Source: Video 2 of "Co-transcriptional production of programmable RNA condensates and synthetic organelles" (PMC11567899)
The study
The authors design four-armed RNA nanostars that fold as T7 RNA polymerase transcribes them from DNA templates and stick to each other through self-complementary kissing loops at the arm ends. The aim is to make programmable RNA condensates. There are no cells in this movie; it is a cell-free bulk sample.

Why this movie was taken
To test how already formed RNA material behaves on heating. Three panels, left to right: designs A, B and C, which have different, mutually orthogonal kissing loops. A carries the malachite green aptamer (red, lit when it binds malachite green), B the Broccoli aptamer (cyan, lit when it binds DFHBI), and C both aptamers (both channels together, shown white). Epifluorescence, contrast-enhanced. The stamp is temperature, not time: the protocol starts at 25 °C and rises 1 °C every 15 min, with imaging after a 10 min hold at each step. The first frame is 25 °C and the last usable one 71 °C. Scale bar 50 µm.

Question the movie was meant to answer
How do the shape, arrangement and fluorescence of each design's RNA material respond to rising temperature, and do the three designs differ?

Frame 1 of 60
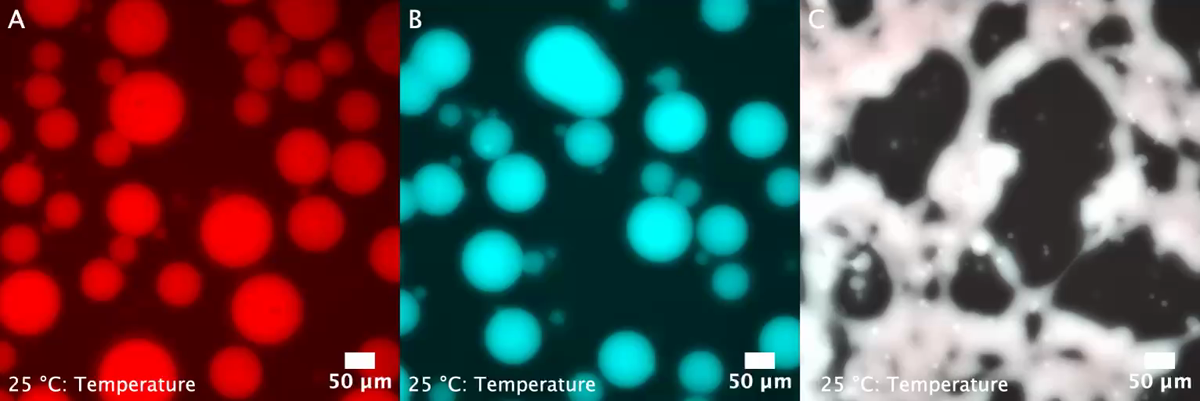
Each RNA nanostar is a four-armed junction whose arm tips carry self-complementary kissing loops. With four weak, reversible contacts per molecule, nanostars link into a dense RNA-rich phase that separates from a dilute solution. The three loop sequences are orthogonal, so each design should bind only its own kind. The aptamers report RNA that is folded well enough to hold its dye: malachite green in A, DFHBI in B, both in C. Heating should shorten the lifetime of the loop contacts, letting the material flow before it dissolves, and eventually unfold the aptamers or release their dyes. Dimming alone therefore will not prove that a condensate has melted.

At 25 °C, A and B are condensed into mostly round droplets, the largest round ones about 130 µm across in A, so their contacts exchanged fast enough during assembly for surface tension to round them. A longer B body looks like two droplets caught partway through fusion, suggesting that relaxation is now slow. C instead forms a continuous, lumpy network around irregular RNA-poor voids. Its thin struts and angular edges have not rounded up, so its contacts are probably too long-lived for it to relax quickly. In the paper's assembly movie, C's network still coarsens over tens of hours, so it is better called a very slowly relaxing gel than a frozen one. Both C aptamers are lit, arguing against gross misfolding. Brightness differences between droplets partly reflect thickness in epifluorescence.

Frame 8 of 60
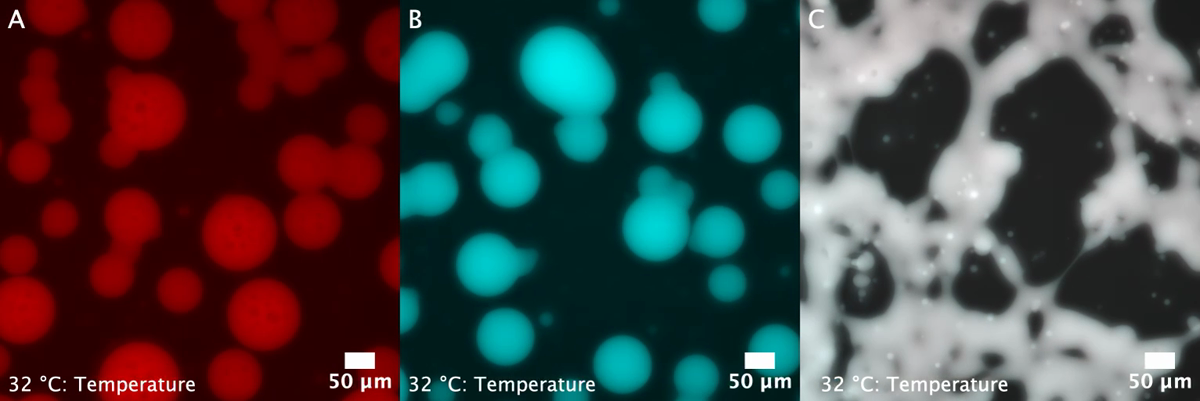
Warming is letting the kissing loops exchange faster, so touching A and B droplets have begun to coalesce well before either design dissolves. In A, a small droplet between two larger ones turns from a point contact into a broad bridge. In B, small satellites flow into a tail on their larger neighbour, and a pair already joined at the edge of the field becomes one elongated body. Most bridges widen only from about 29–31 °C, although many of these droplets already touched at 25 °C. The contacts therefore were slow to open, and the bridges take tens of minutes to grow, which implies a very viscous liquid, probably with low surface tension.

A dims faster than B while isolated droplets keep their size: a 60 µm A droplet loses nearly 40% of its signal, a similar B droplet about a quarter. Malachite green release or a lower dye yield therefore explains A better than RNA loss. Bleaching probably adds little, because in the paper's unheated movie dispersed malachite green RNA loses only about 0.5% per image. C's malachite green signal also falls slightly relative to Broccoli. Dark specks emerging in the large A droplets are probably RNA-poor pockets hidden at first by saturation; A droplets in the unheated movie hold similar ones.

C softens only in fine texture. Its voids and thin struts persist, supporting longer-lived contacts.

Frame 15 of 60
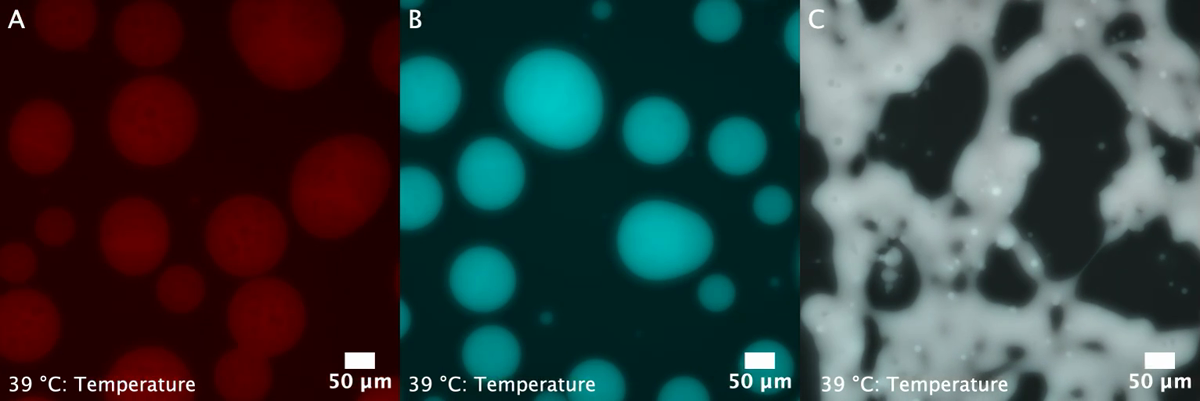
Kissing loops in A and B now exchange fast enough for surface tension to finish fusions that had stalled below 32 °C. In A, a cluster of small droplets collapses into one large body, and a touching trio becomes a single ellipse. B droplets absorb their satellites. One has swallowed its satellites when it fuses with a neighbour, still necked at 37 °C but a smooth egg by 39 °C. A similar-sized B body needed about 60 minutes, from 32 to 36 °C, to smooth out its neck, and this pair about 30, from 36 to 38 °C. Viscosity has therefore probably fallen more than surface tension. Isolated droplets keep their size, so most RNA remains condensed.

A dims strongly without shrinking, again pointing to malachite green release or reduced dye yield. C shifts further toward its Broccoli signal, consistent with the malachite green signal failing first.

C keeps its voids and thin strands, and even its touching beads stay unfused, yet the network as a whole starts to creep. A free edge slides into view from 34–36 °C, and landmarks near it move about 50 µm inward while those on the far side move about 25, so the network is contracting as well as shifting. Its loop contacts probably still outlive each heating step enough to block local fusion, but the strands yield slowly under tension.

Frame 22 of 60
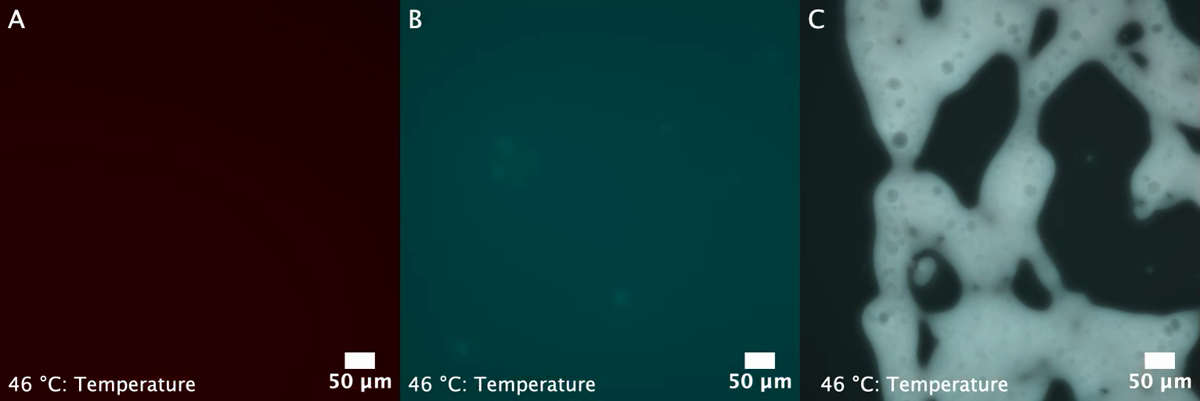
A and B dissolve while C begins to flow. In A, neighbours fuse rapidly at 40–41 °C, small vacuoles open inside the droplets by 42 °C, and isolated droplets shrink, one from about 120 µm at 40 °C to 54 µm at 43 °C; none remain by 44 °C. The solution around them brightens as this happens, and the whole-field malachite green signal drops only about 5% per step, with no jump when the droplets vanish. The RNA has therefore spread into solution rather than simply lost its dye.

B follows about 2 °C later. Its droplets swell by roughly 10% in diameter from 41 to 43 °C as round RNA-poor vacuoles fill them, at 42 °C in the smaller ones first. The surrounding solution brightens, at 45 °C the droplets are smaller and diffuse, and by 46 °C almost only an even glow is left. The nanostars have dispersed with Broccoli still lit, so the kissing loops fail before the aptamer does. Vacuoles probably form because the dense phase now holds less RNA, and solvent separates inside faster than it can escape.

C's loops now exchange fast enough for surface tension to act. Its edges smooth, bright beads merge in, a thin strand snaps, small voids close, and three beads trapped in one void fuse into a single oval. The free edge retreats more than 100 µm and the large void beside it narrows, so the network is being drawn inward. It stays condensed, so its contacts are clearly the strongest.

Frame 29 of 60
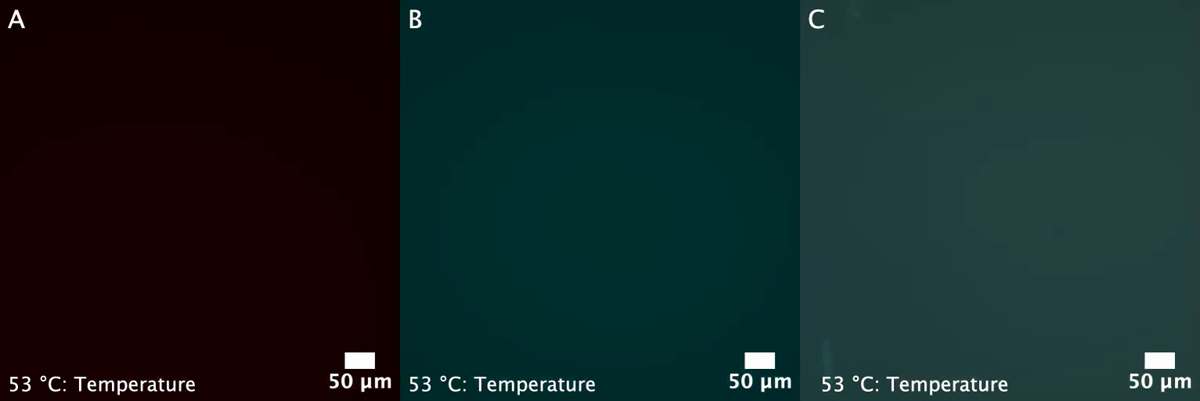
C's kissing loops now fail collectively, and the network dissolves from within, about 5 °C above B. Fine RNA-poor vacuoles spread through it at 47 °C, clearest along edges and narrow struts, and by 48–49 °C they crowd into a foam with RNA-rich walls. The free edge stops retreating and the network swells instead: the neck thickens and neighbouring voids shrink, one large void losing nearly half its area between 46 and 49 °C. This supports solvent separating inside the dense phase faster than it escapes, as in B.

C behaves as a liquid just before it goes. The oval trapped in one void rounds into a single bead by 47–48 °C, and by 50 °C the surviving large voids have smooth, rounded ends, although the network never collapses into droplets. By 51 °C only wisps tracing former edges and junctions remain in a bright haze, perhaps the last RNA-rich films or RNA held on the glass. By 53 °C the glow is nearly even. C's total Broccoli signal falls only gradually through the collapse, so the nanostars have dispersed with aptamers still lit.

B's even glow dims with no condensate left to lose, so Broccoli is probably releasing dye, fluorescing less or starting to unfold. A stays featureless.

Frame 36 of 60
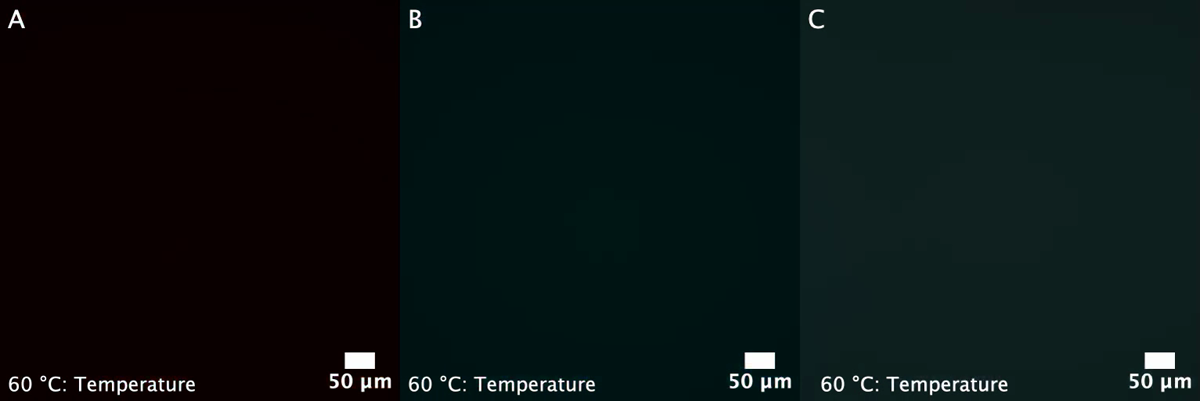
C's last condensed material dissolves, leaving dispersed RNA in all three designs, and from here the movie mainly reports aptamers losing signal. The wisps still visible at C's margins at 53 °C fade over the next two degrees and are gone by 56 °C. They probably held the most slowly dissolving RNA, or RNA stuck to the glass.

The even glow in B and C then declines gradually to 60 °C. A, already faint, becomes almost black, but it too loses only about half of what it had at 53 °C, much as B and C do. This smooth fading contrasts with the condensates, which collapsed within a few degrees. A network can fail collectively once too few kissing loops hold, whereas dispersed aptamers probably lose dye or unfold one by one. All three fade together despite different loops and melting points, so the cause lies in the aptamers and dyes rather than the loops. Bleaching is probably minor for Broccoli, because dispersed RNA in the paper's unheated movie keeps that signal almost unchanged over more than a day of imaging. RNA hydrolysis during hours of heating could add to the loss; only cooling would show whether it is reversible.

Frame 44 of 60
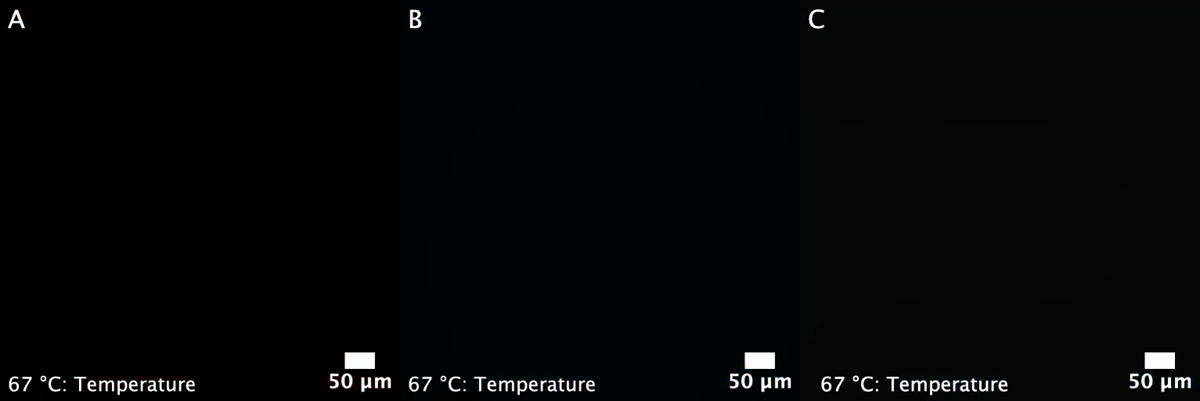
The dispersed nanostars in B and C lose nearly all their remaining Broccoli signal, so by 67 °C few, if any, aptamers still hold DFHBI in a fluorescent state. Their featureless glow sinks gradually between 60 and 65 °C and is close to black by 66–67 °C, while A has almost nothing left to lose. C's residual signal also shifts from Broccoli-dominated to nearly balanced between the two channels, which probably means both aptamers are now near background, although ratios this faint are unreliable.

In other work, Broccoli has a melting temperature of about 48 °C (PMC4923196), so thermal unfolding with dye release is a likely main cause. Brightness here cannot separate that from thermal quenching or RNA hydrolysis. Darkness also does not show that the nanostars themselves have come apart: their longer paired arms may well outlast the aptamer fold. The evidence that B and C dissolved remains their earlier even glow, seen while Broccoli was still lit.

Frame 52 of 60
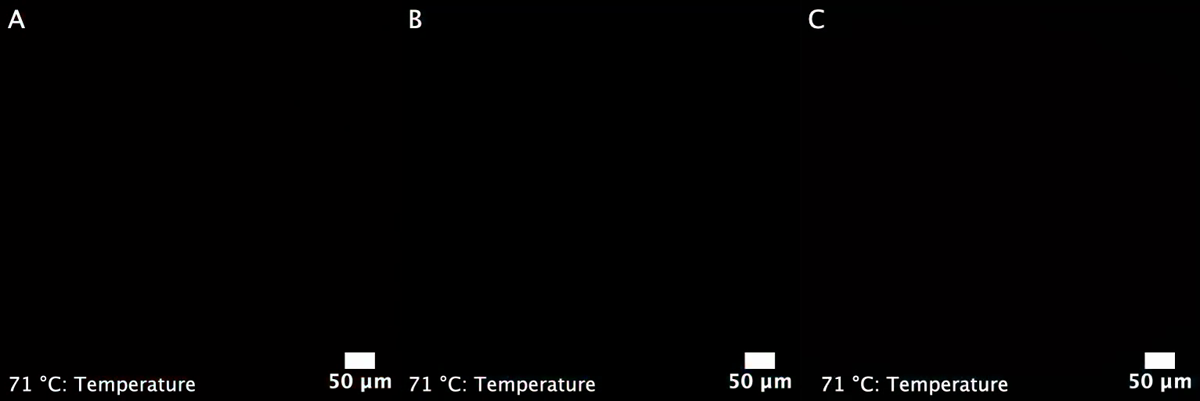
The dispersed nanostars give no usable aptamer signal by the end of the ramp. B's last trace of Broccoli fluorescence fades by about 69–70 °C, C's remaining glow sinks to background, and A was already dark. No structure reappears in any panel, although RNA whose aptamers no longer light up their dyes would be invisible, so this darkness says nothing new about how the RNA is arranged. Nor does it show whether the arms have melted or the strands have been hydrolysed.

The informative changes therefore came earlier. A dissolved around 43–44 °C, B around 45–46 °C and C around 49–53 °C, each with aptamer signal still present; A's was the faintest, but its solution brightened as its droplets shrank. Since the designs differ in their kissing loops, loop strength probably sets this order, though the different aptamers could also contribute. Cooling would test whether folding and condensation recover.

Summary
Four-armed RNA nanostars condense through many weak kissing-loop contacts, and heating shortens those contacts until the material flows and then disperses. At 25 °C, A and B are mostly round droplets, whereas C is a continuous network with irregular voids, probably a very slowly relaxing gel. By 39 °C (about 3.5 h), A and B droplets have fused into fewer, larger bodies, while C keeps its voids but starts to contract from a free edge. A's droplets shrink from 41 °C as the solution around them brightens, and are gone by 44 °C (4.75 h). B swells, fills with vacuoles at 42–44 °C and is an almost even glow by 46 °C (5.25 h). C retreats further and smooths, foams from 47 °C (5.5 h) and is nearly uniform by 53 °C (7 h), with the last wisps gone by 56 °C (7.75 h).

Aptamer signal follows its own course. Malachite green fluorescence falls while A is still condensed, but in all three designs some signal outlasts the condensates. It then fades from the dispersed RNA, and all panels are dark by 71 °C (11.5 h).

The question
The movie answers this largely. A and B coalesce and then disappear, whereas C holds its network and dissolves later. Frames 1 and 15 show the contrast, frames 17–22 the loss of A and B, and frames 23–29 the loss of C. All three disperse rather than merely darken: the solution brightens as the dense phase goes, and whole-field signal falls smoothly with no jump. Fluorescence falls in every design, but release, unfolding, quenching and hydrolysis cannot be separated. Bleaching is probably a small part, since the paper's unheated movie loses signal far more slowly per image. The designs do differ, in the order A, B, C, but each has one field, and aptamer and RNA concentration may vary alongside loop sequence.

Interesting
All three designs form RNA-poor vacuoles just before dissolving. B and C swell as they do so, whereas A shrinks. The dense phase may shed solvent internally faster than it can escape. I am confident of the vacuoles, moderately of the cause. Slower heating, smaller droplets and confocal imaging with covalently labelled RNA would test it.

C contracts by tens of micrometres before it melts, trapped beads in one void fuse into a round one, and its voids round only at about 50 °C. Surface tension probably pulls on a network whose contacts relax slowly, with glass adhesion perhaps pinning parts of it; I am moderately sure. FRAP across temperature, passivated glass, and annealing just below 47 °C followed by slow cooling would separate these.

A's malachite green signal drops strongly while its droplets fuse and persist, and C's signal balance shifts the same way. Dye binding or yield probably weakens before the loops fail. I am fairly sure that signal and condensation uncouple. Extra dye, recooling and a covalent RNA label would identify the cause.

